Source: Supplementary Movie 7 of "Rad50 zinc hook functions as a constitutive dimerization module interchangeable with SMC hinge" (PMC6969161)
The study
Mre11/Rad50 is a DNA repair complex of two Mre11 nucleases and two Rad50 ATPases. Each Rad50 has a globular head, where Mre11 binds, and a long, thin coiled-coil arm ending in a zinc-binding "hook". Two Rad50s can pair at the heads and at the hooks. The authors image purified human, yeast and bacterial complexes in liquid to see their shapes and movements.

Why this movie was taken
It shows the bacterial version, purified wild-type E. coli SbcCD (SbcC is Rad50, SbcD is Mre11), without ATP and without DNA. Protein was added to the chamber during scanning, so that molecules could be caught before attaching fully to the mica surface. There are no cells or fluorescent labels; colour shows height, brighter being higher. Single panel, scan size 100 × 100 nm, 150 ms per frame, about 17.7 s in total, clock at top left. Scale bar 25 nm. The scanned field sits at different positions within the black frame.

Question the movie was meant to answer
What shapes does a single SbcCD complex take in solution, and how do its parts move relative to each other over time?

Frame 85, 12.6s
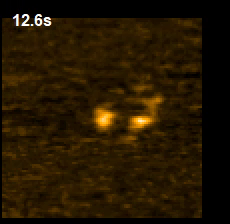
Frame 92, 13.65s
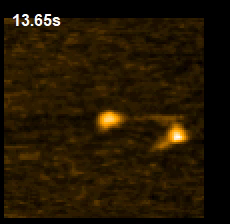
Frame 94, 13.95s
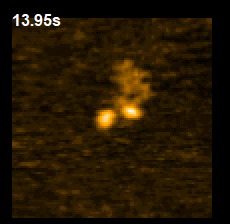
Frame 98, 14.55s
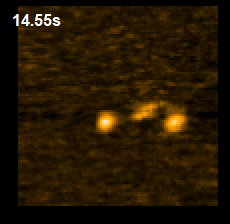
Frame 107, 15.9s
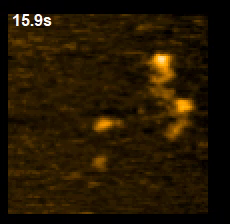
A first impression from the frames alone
The head end opens far wider than an SbcD bridge should allow, yet the complex stays together. The frames show two globules about 18-44 nm apart, often with no direct bridge (12.6, 14.55, 17.4 s). They return to about 13-15 nm at 12.9 and 13.95 s, and bent strands link them again at 16.05 and 16.65 s. The SbcD dimer is usually pictured as the permanent base that holds the SbcC heads, with the hook as the contact that opens. Here the reverse looks more likely: the head end opens without ATP and the distal arm end keeps the molecule whole. Assigning the globules to heads and the tether to hooks is inference. This is probably close to the study's main result, so it is important but not necessarily new.

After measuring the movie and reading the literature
Repair complex opens at heads, stays tied elsewhere
In this atomic-force movie of one bacterial DNA-repair complex without ATP, two globules, most likely its heads, move up to about 45 nm apart and come back while thin material still links them, which is the main result the paper itself reports and draws.

Mre11/Rad50 complexes can join in two places: at the globular heads, where two Mre11 subunits also sit, and at the zinc hook at the far end of the arms. The first reader saw the heads of one E. coli complex part widely while the molecule stayed whole, and proposed that the head end opens and the arm end holds.

What cannot be tested comes first. Nothing in this movie labels a head, SbcD or the hook, and there is no SbcCD hook mutant. It is one molecule.

The separation is real. After 12.3 s, 18 of 37 frames show two bright globules at least 30 nm apart, up to 45 nm. They return once to 13 nm, at 13.95 s; the later excursion is still open when the movie ends. Both globules lie on the same scan lines in 9 of 18 wide frames, so one body scanned twice cannot explain them. Direct bridges are invisible at ordinary contrast in 17 of 18 wide frames, as the reader said. A more sensitive path test finds material brighter than every background path in 17 of 18, and in 11 of 11 positive controls, although gaps remain.

One correction: this is the second opening. The movie begins open, with 42-43 nm at 0.6-0.75 s, closes from about 4.5 s, flickers near 10.8 s and opens again.

One measurement cuts against a simple splitting story. The anchored blob halves in footprint at the second opening, but in the first opening it stays at 101 nm2, and total brightness falls from 66 to 49. An unequal sharing of SbcD would fit, but so would a folded arm or an extra bound protein.

Of five other movies, human MRN shows parted globules joined by an arch, three human rings stay closed in sampled frames, and the hook mutant shows the reverse.

The best explanation, about 80%, is reversible head opening with the arms joined elsewhere. The hook as the lasting tie is inferred; contact along the arms would look the same.

This is the paper's own main result. The abstract states it, the text cites this movie, and Fig. 3d draws it. The paper also shows that human Mre11 does not clamp the heads shut: Rad50 alone is opened less often than Mre11/Rad50. Condensin does much the same. What is left is a distance trace and a weak hint that the two openings differ.

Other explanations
1. One globule is both heads, the other is the hook or folded arm: about 9%. For: in frames 1-30 the large globule keeps a two-head-like footprint. Against: late globules are equal (ratio 1.01) and hooks in human rings are faint. 
2. A second molecule or sub-complex next to the first: about 6%. For: early summed brightness exceeds the late sum; other molecules cross the field edge (frames 38-44, 75-79). Against: the pair merges and parts, with linking material in 17 of 18 wide frames. 
3. One fast body scanned more than once: about 2%. Against: shared scan lines in 9 of 18 wide frames; undecided in the other 9. 
4. Fully parted halves, each stuck to mica: about 3%. Against: return to 13 nm at frame 94, link, later tethering in Fig. 3d. 
Joining by mid-arm contact rather than hook is a variant of the main explanation and cannot be decided.

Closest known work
Nearest: PMC6969161 (source, opened): same molecule and same claim, with a human hook-mutant control. Left over here: only the distance trace and globule sizes of this one movie. 
PMC4785793 (opened): high-speed AFM of condensin Smc2-Smc4 without ATP or DNA; heads part while the hinge stays joined, with head distances measured; different protein, no Mre11. 
PMC9061753 (opened, passages): yeast Mre11-Rad50 by EM, dimers with a globular head and arms open or closed at the hook; differs in which end opens. 
PMC12446458 (opened, passages): human MRN cryo-EM; cites SbcCD work where ATP opens the coiled coils; no wide head parting in the passages read. 
PMC5093744 (abstract only): very stable zinc-hook dimer, consistent with a lasting hook contact.

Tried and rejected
Display rescaling as the cause of the shrinking blob: background stays near 22 and the second globule does not shrink. One-body double image as the whole story: shared lines in 9 of 18 wide frames. First opening at 12.3 s: 29 of 30 opening frames already have two globules. Size halving as a general mark of opening: rejected, absent in the first opening. Frame-wise p value of 2e-15: withdrawn in favour of the 2.5% shift null. Threshold connectivity as evidence of a strand: fails in 17 of 18 wide frames, replaced by the path test with positive controls. Distances of about 53 nm in frames 35-44 and 79, and 43 nm at frame 46: not trusted as head distances.

